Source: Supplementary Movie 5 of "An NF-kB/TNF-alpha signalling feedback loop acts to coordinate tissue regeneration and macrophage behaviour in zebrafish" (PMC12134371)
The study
The authors cut the tailfin of living, anaesthetised zebrafish larvae, film the immune cells that respond, and test what NF-kB and TNF-alpha signalling do in macrophage behaviour and fin regrowth.

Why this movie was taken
It is the control for movies of injured larvae given NF-kB pathway inhibitors. The matching figure gives the control as DMSO, added immediately after amputation; the movie legend says only injured tailfin. Larvae are 3 days old according to the figure (the methods say 2 days). Macrophages are red (fms:gal4; UAS:NfsB-mCherry); no other marker is shown. Single panel, injury at the bottom. The printed clock appears to run from 0:00:00 to about 5:29:34 (hours:minutes:seconds) over 50 frames, so about 6.7 min apart; how clock zero relates to the cut is not stated. The paper describes tracking macrophages within 100 µm of the injury for 4 h after the cut. Scale bar 50 µm.

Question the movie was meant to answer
How do macrophages in the tailfin move and behave after injury when no inhibitor is given?

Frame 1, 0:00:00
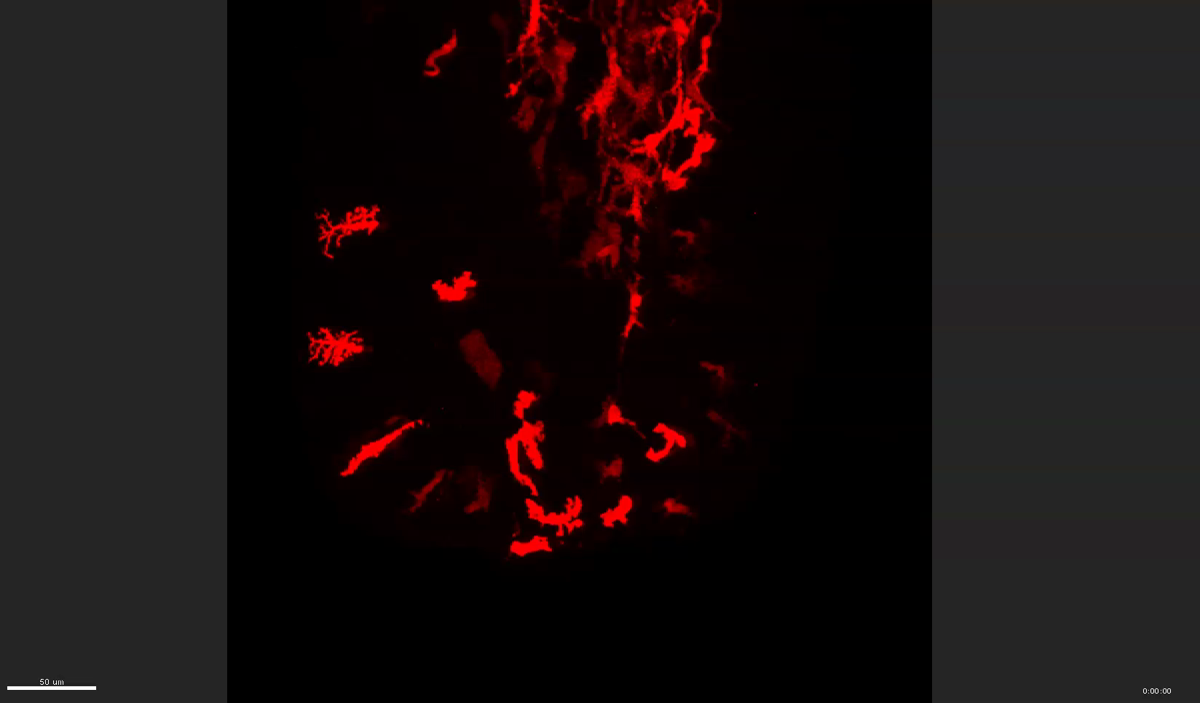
The tailfin fold of a zebrafish larva is two thin epidermal sheets around a little collagen-rich matrix and sparse mesenchyme, patrolled by macrophages. In work on this and similar wounds, cut tissue releases signals such as hydrogen peroxide, ATP and chemokines. Macrophages crawl in, clear debris and dying neutrophils, and some switch on TNF-alpha, partly through NF-kB, which helps set the balance between inflammation and regrowth. Without an NF-kB inhibitor, this larva should show how macrophages normally move and change shape after injury.

At clock zero macrophages already occupy the injured end: about ten mCherry-positive cells lie within roughly 100 µm of the cut, several at its margin. They may be early recruits or residents, since the delay after cutting is unknown and one frame cannot show movement. Their shapes differ: lobed, bent or stretched cells near the wound look like motile macrophages, while two finely branched cells in the lateral fin fold look more like stationary, surveying ones. The dense, branching mCherry network along the tail axis probably mixes macrophages with fms-expressing pigment cells (xanthophores), because the fms promoter is active in both. The dimmer cells may lie out of focus or express less reporter, so dimness says nothing about activation.

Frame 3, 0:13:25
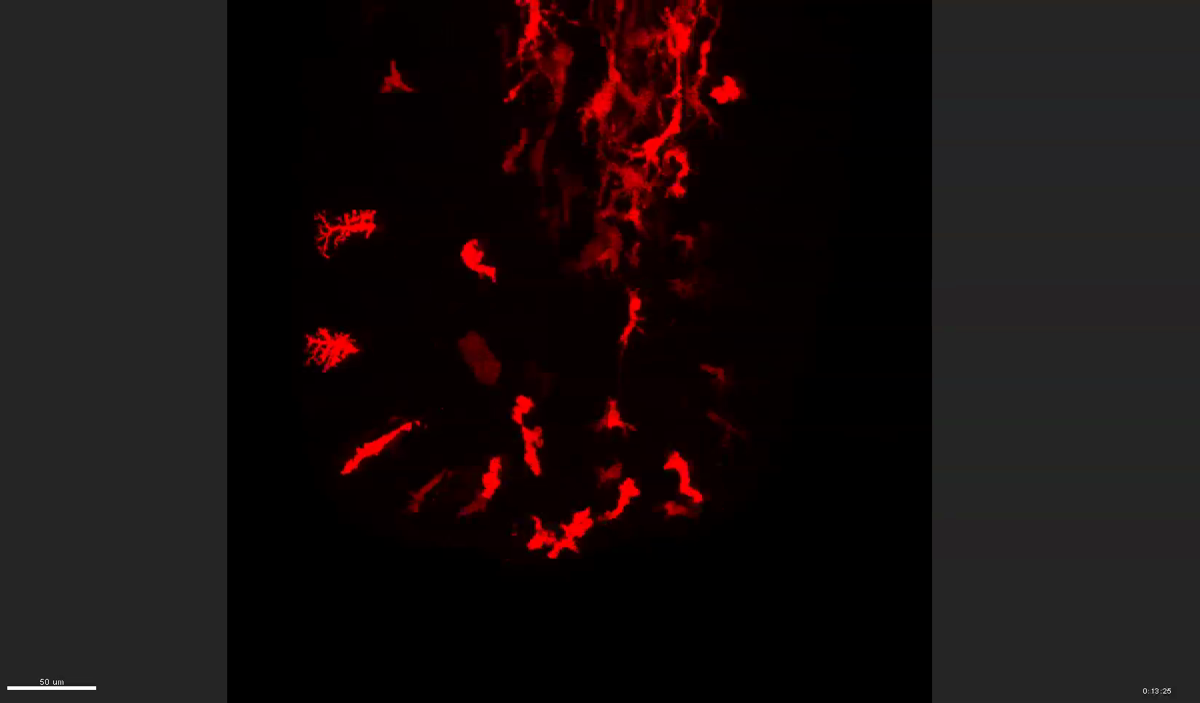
Some macrophages are crawling while others hold position, and over these 13 minutes they show no clear net movement toward the cut. A curved macrophage near the wound lunges about 35 µm toward the margin, then partly doubles back. A neighbour separates from its partner and shifts sideways, while a lobed cell farther in rounds its front, trails a tail and moves roughly 20 µm away from the cut. These rapid reshapings fit actin-driven amoeboid crawling. Mixed directions could mean local searching among competing cues, but two steps are too few to rule out directed recruitment.

Macrophages at the margin gather into a touching or overlapping cluster; contents and phagocytosis cannot be seen. A cell also pulls out of the axial network, supporting motile macrophages there among fixed cells.

The two branched fin-fold cells stay anchored, adjusting only fine processes. The stretched cell near the wound barely moves, so its shape alone was a poor sign of motility.

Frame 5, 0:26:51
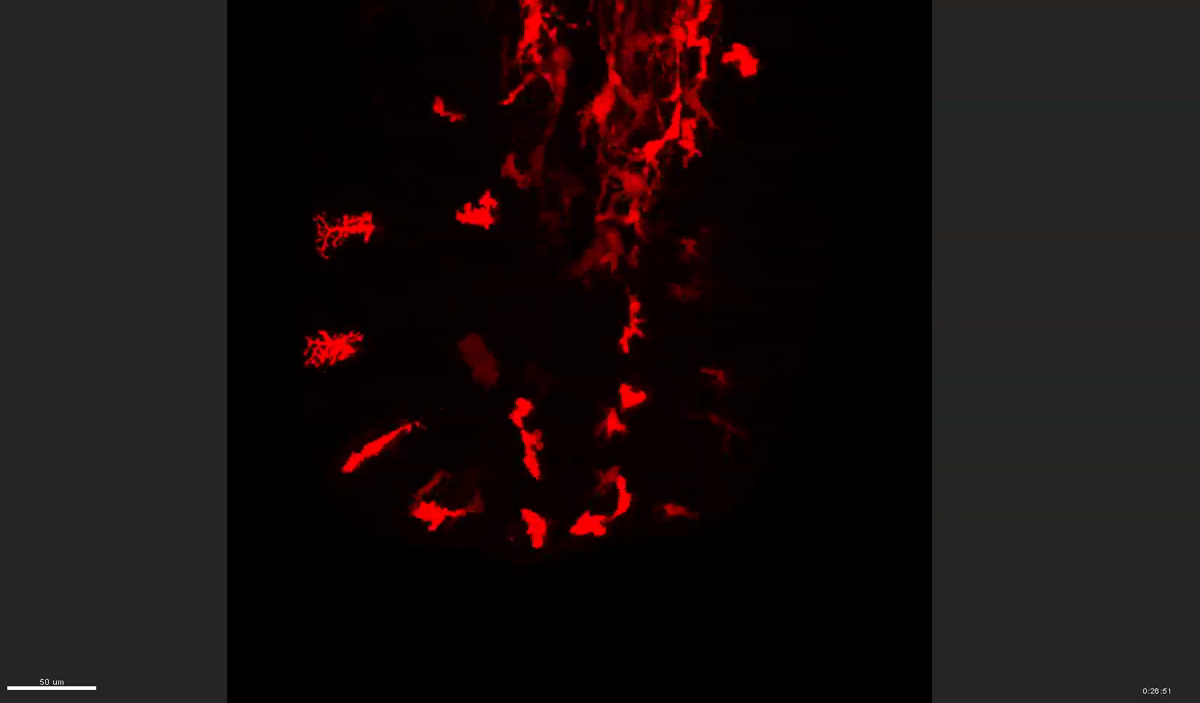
Motile macrophages keep patrolling the wound region instead of converging on it. One at the flank of the wound apparently crawls about 40 µm away from the cut within one frame interval (roughly 6 µm/min), then slows and rounds up beside a stationary, three-pronged cell. Contact or a local cue may have stopped it. Another turns and moves about 30 µm sideways along the margin, where wound cues or the tissue edge may be guiding it.

The cluster proves transient: one macrophage separates, while another becomes continuous in outline with a neighbour. This argues against stable aggregation, though brief contact could still allow debris sampling. The lobed macrophage farther in travels another 25 µm away from the cut, so its retreat persists.

With one departure and no clear arrival, the margin gains no macrophages. The stretched, two-lobed and finely branched cells remain anchored; because fms also marks xanthophores, my earlier reading of the branched cells as surveying macrophages was too confident.

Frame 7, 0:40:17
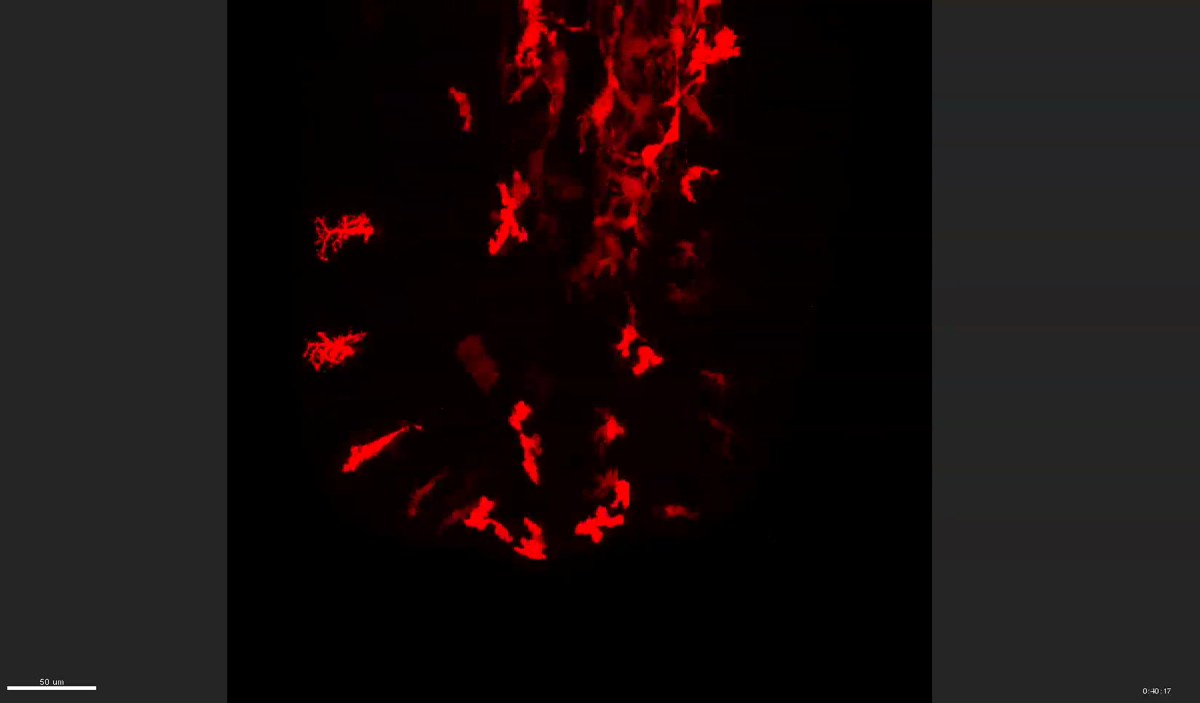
Macrophages are redistributing within the injured fin rather than gathering at its edge. One marginal macrophage leaves a dimmer, stationary neighbour and crawls about 25 µm along the wound, reaching a thin process ahead of it toward the next cell, which splays and then flattens against the margin. Movement along the cut fits local searching or guidance by the edge. The pair beside them parts and touches again within minutes, further evidence that contacts are transient.

The macrophage that had rounded up beside the three-pronged cell leaves, moving another 20 µm or so from the cut to meet an elongated cell, so that contact only paused it. Farther in, a dimmer macrophage crawls down beside the tail axis and meets the lobed macrophage, so the long shape they now form is probably two cells, not one stretching. Another emerges from the axial network toward the wound, but remains roughly 200 µm away: possible recruitment, not arrival.

The branched and stretched cells stay anchored, so drift cannot explain these movements. The elongated cell, however, slides about 8 µm toward the cut.

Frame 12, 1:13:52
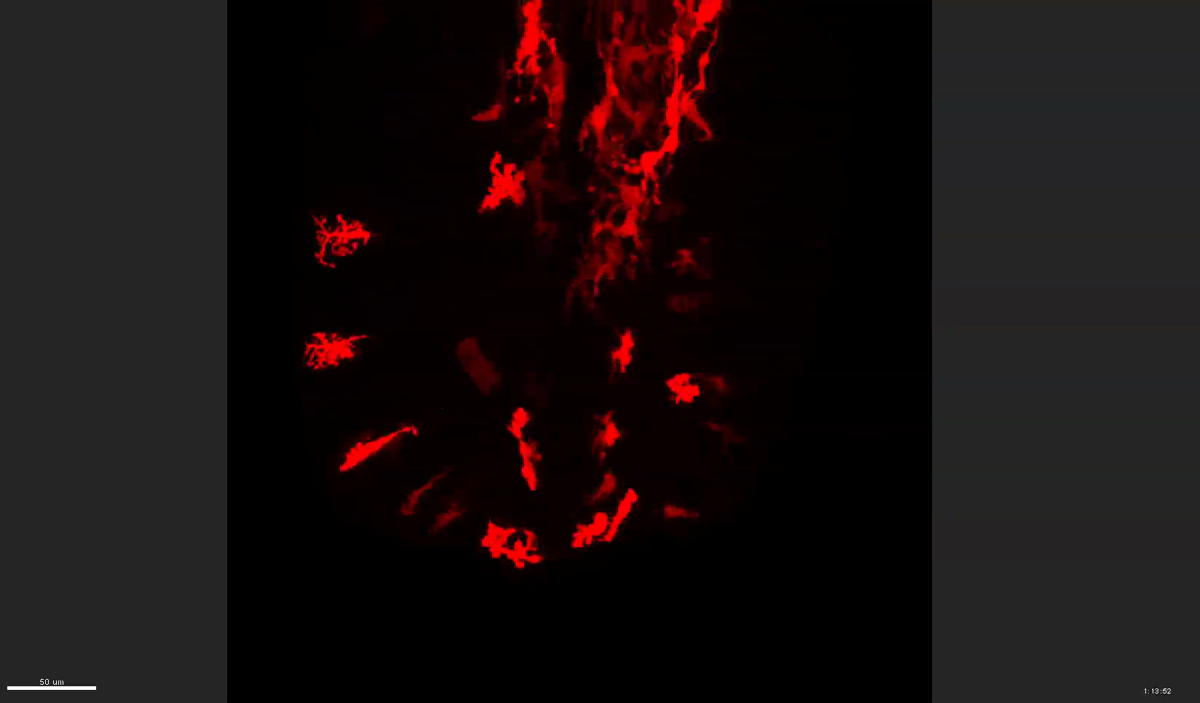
Macrophages at the wound edge now stay put and interact, while those farther in keep roaming. Two neighbours at the margin meet within one frame interval and stay touching, reshaping into a lobed, ring-like outline. The adjacent pair also remains in contact while bending, looping and stretching into a chain. My view that contacts here are always brief was therefore too general. Probably adhesion or a local cue such as debris holds them, though uptake cannot be seen and they may merely overlap.

The macrophage touching the elongated cell leaves, crawls about 25 µm sideways within one interval, then slows and compacts beside a dim cell: again a fast run followed by a pause.

No newcomer reaches the margin. The cell I flagged as possible recruitment returns to the axial network, another leaves the field away from the wound, and the lobed macrophage and its dimmer companion stay side by side, ending about 15 µm farther from it. The elongated cell shortens and creeps another 6 µm toward the cut. One branched cell sends a long process toward the midline without moving its body.

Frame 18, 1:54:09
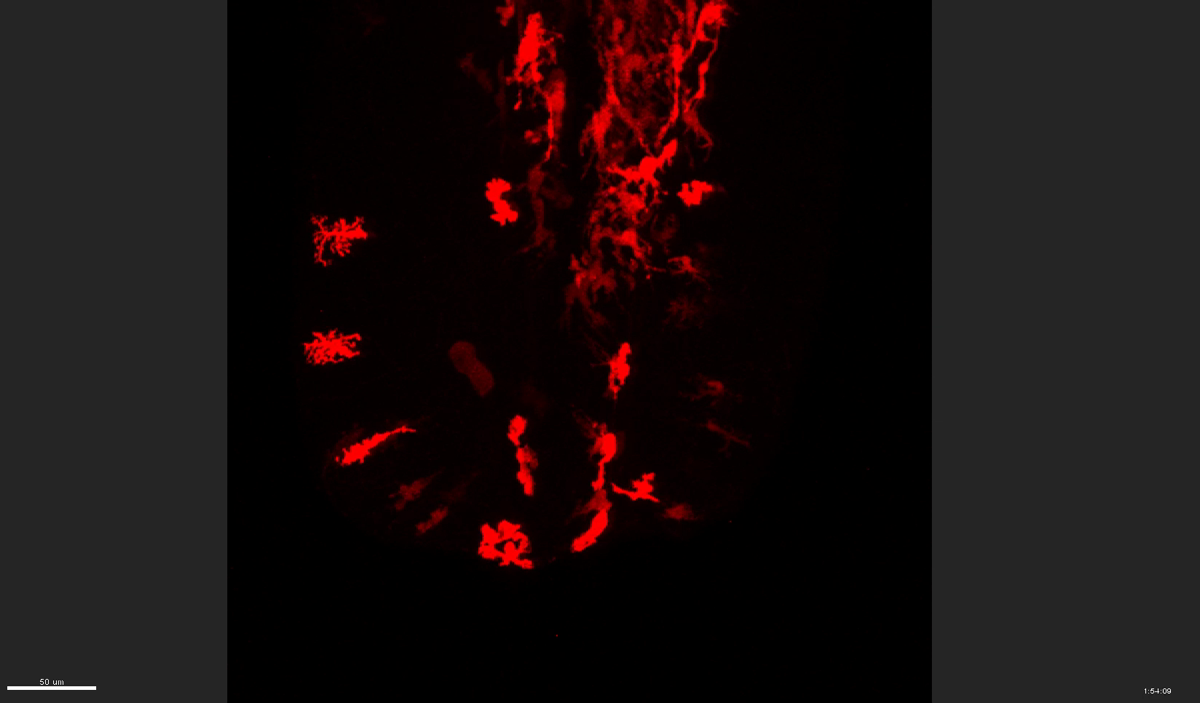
A macrophage now apparently does head toward the wound, the first clear approach so far. The one that had paused beside a dim cell reaches toward the cut, draws back, and touches the elongated cell, then stretches past it to the three-pronged cell nearer the edge, ending about 35 µm closer to the cut. It finally reaches toward a marginal macrophage, forming a continuous chain. Moving from cell to cell in line suggests guidance by a fin structure, cell contact or a local cue, though overlap makes its identity less certain.

Meanwhile the looping marginal pair pulls apart: one macrophage stays stretched at the edge, while the other crawls roughly 20 µm sideways and spreads new protrusions. Their contact was therefore prolonged but reversible. The ring-like pair stays put and keeps remodelling its lobes.

Farther in, the retreating macrophage stops, withdraws its protrusions and rounds into a smooth oval for about 13 minutes, its outline shrinking from roughly 230 to 140 µm², then opens into two similar lobes. This could be mitotic rounding followed by early division, or a migratory pause; its dimmer companion might also lie underneath. Another macrophage emerges beside the axial network, still about 200 µm from the cut.

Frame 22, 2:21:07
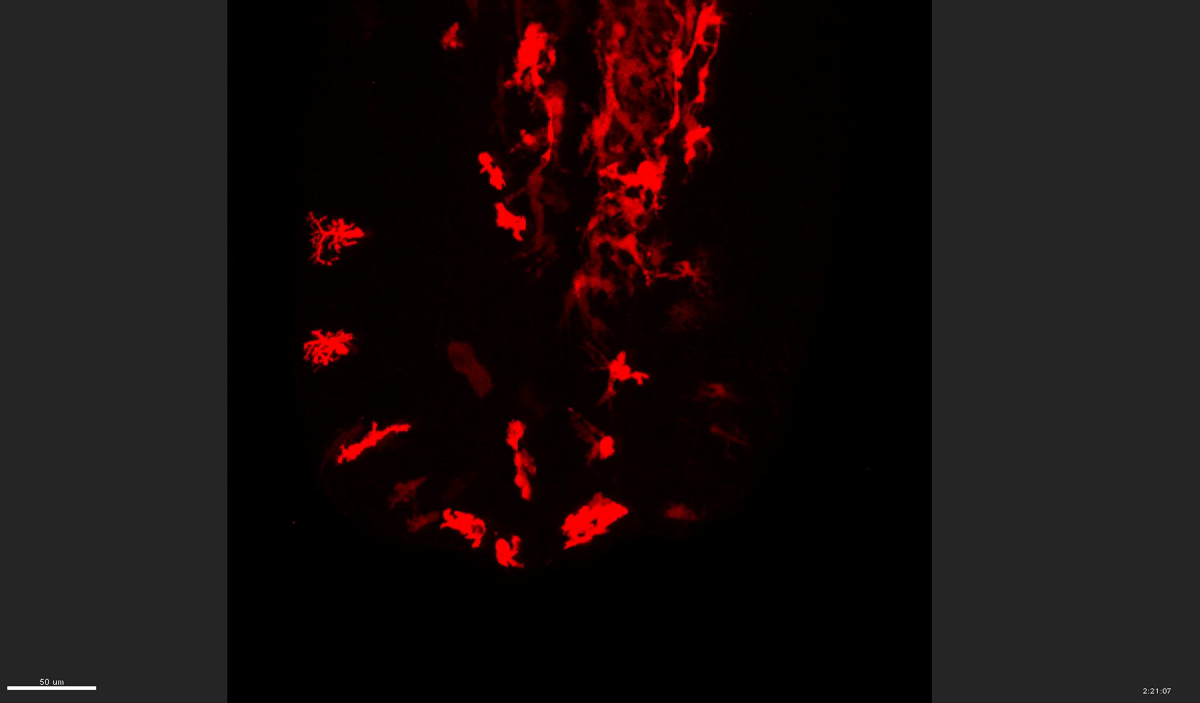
A roaming macrophage now completes its approach and joins others at the wound edge, the first clear arrival. Within one frame interval the chain detaches from the stationary cell it had stretched past, and the neighbour that had crawled sideways pulls back too. Probably three macrophages then pack into one broad, shifting mass at the margin. A shared local cue such as debris, or adhesion between cells, could hold them; the dark gaps may be spaces between cells or unlabelled contents, and neither uptake nor fusion can be resolved.

The ring-like pair does the opposite: one macrophage reaches along the edge and separates, while the other stays. Clustering is therefore local and reversible even as the margin gains a cell.

Farther in, the macrophage that had rounded and become two-lobed splits into two equally bright cells of similar size (roughly 130 and 150 µm²), which touch and then part again. Rounding, two lobes and an even split in sequence make division likely, so macrophages may increase by proliferation as well as by migration. Two overlapping cells coming apart cannot be excluded without a nuclear marker. The macrophage that had emerged on the other side of the axial network returns to it, about 30 µm farther from the cut, so emerging again did not mean recruitment.

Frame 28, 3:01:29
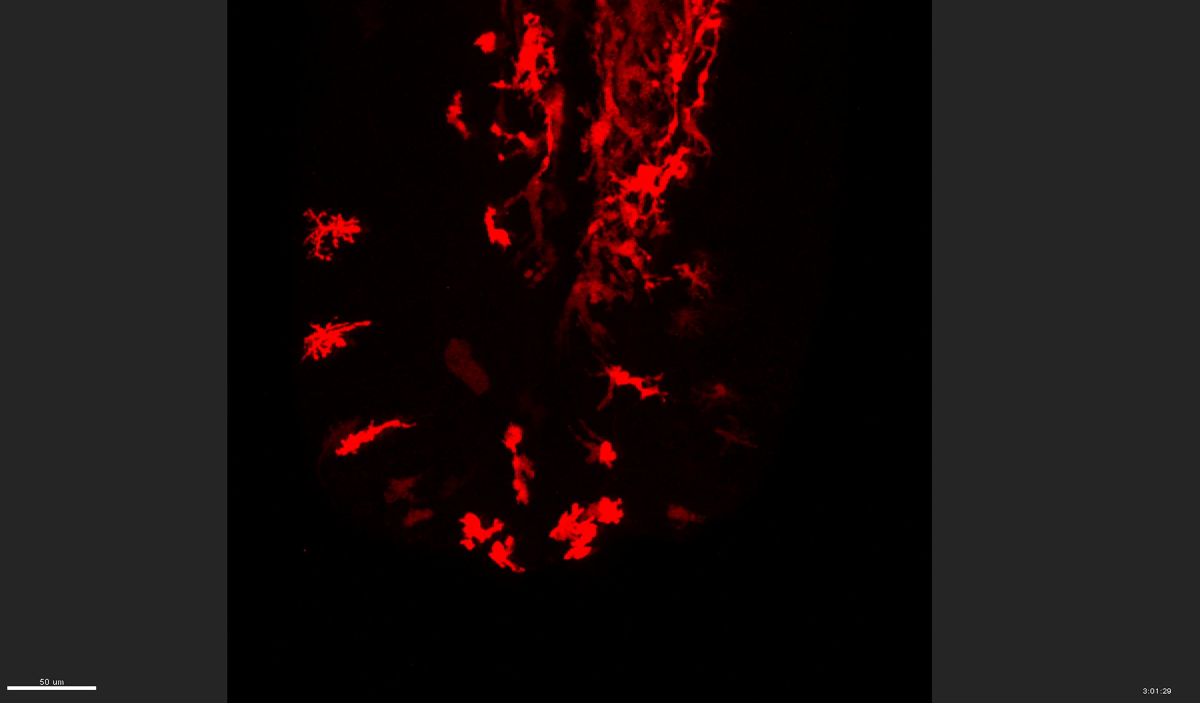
Macrophages at the wound edge settle into local remodelling, with no new arrival. The broad marginal mass opens into separate lobes with dark gaps between them but does not disperse, so its cells probably stay in contact while shifting protrusions. Bright mCherry area within about 35 µm of the edge is now some 40% above its average over the first two hours, while within 100 µm it has changed little: nearby macrophages have moved to the edge and spread there more than new ones have come in. The separated neighbours reunite after one stretches along the edge and retracts, so contacts here form and break repeatedly.

Farther in, the two probable daughter cells part and behave independently. The one nearer the wound curls, rounds up and stretches almost in place. The other withdraws toward a macrophage approaching along the axial network; after they meet, I cannot tell which is which. Across the axis, a macrophage emerges briefly and returns.

The elongated cell, now three-pronged, lengthens sideways, and a branched fin-fold cell again extends one long process toward the midline, not the cut. Neither migrates far, so this is polarised reshaping, and it does not settle whether the branched cell is a macrophage or xanthophore. A dim branch of the axial network extends about 15 µm toward the cut, partly carried by shifting tissue.

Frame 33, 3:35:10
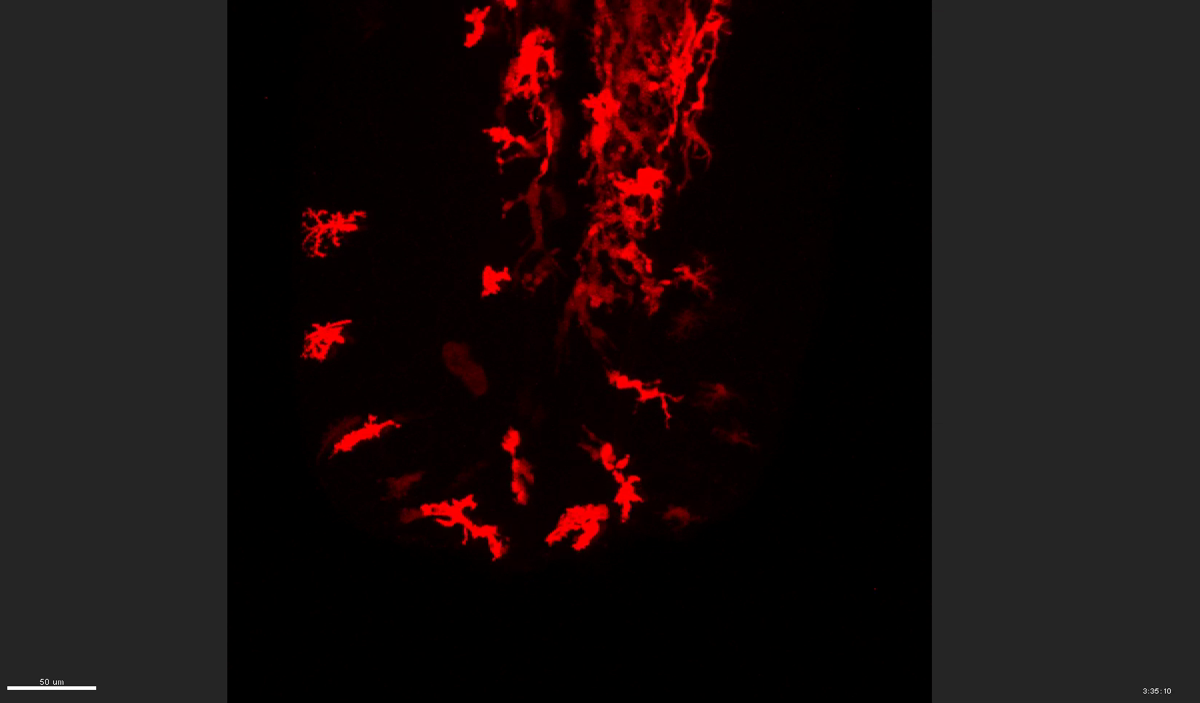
Macrophages can leave the wound edge as well as reach it, so the margin holds a changing population. The broad mass persists through several reshapings, then one macrophage breaks away within one frame interval. It opens into a ring-like shape and spreads until it touches the stationary cell just inside the edge. Probably two macrophages stay behind as a folded, horseshoe-shaped group. The dark centre of the ring could be a large vacuole or a loop of protrusions, so it does not establish phagocytosis. The neighbouring pair parts as one cell stretches along the edge toward a dim cell, then rejoins.

Farther in, the probable daughter cell nearer the wound moves steadily about 30 µm toward the cut, at roughly 1 µm/min, but remains about 160 µm away. Another macrophage runs close to it, then apparently reverses 50 µm or more in one interval (about 8 µm/min), so even nearby cells do not share one persistent direction.

The formerly elongated, deeper cell extends a branch toward the cut with little movement of its body. The branched fin-fold cell retracts its long process, so its polarisation was temporary.

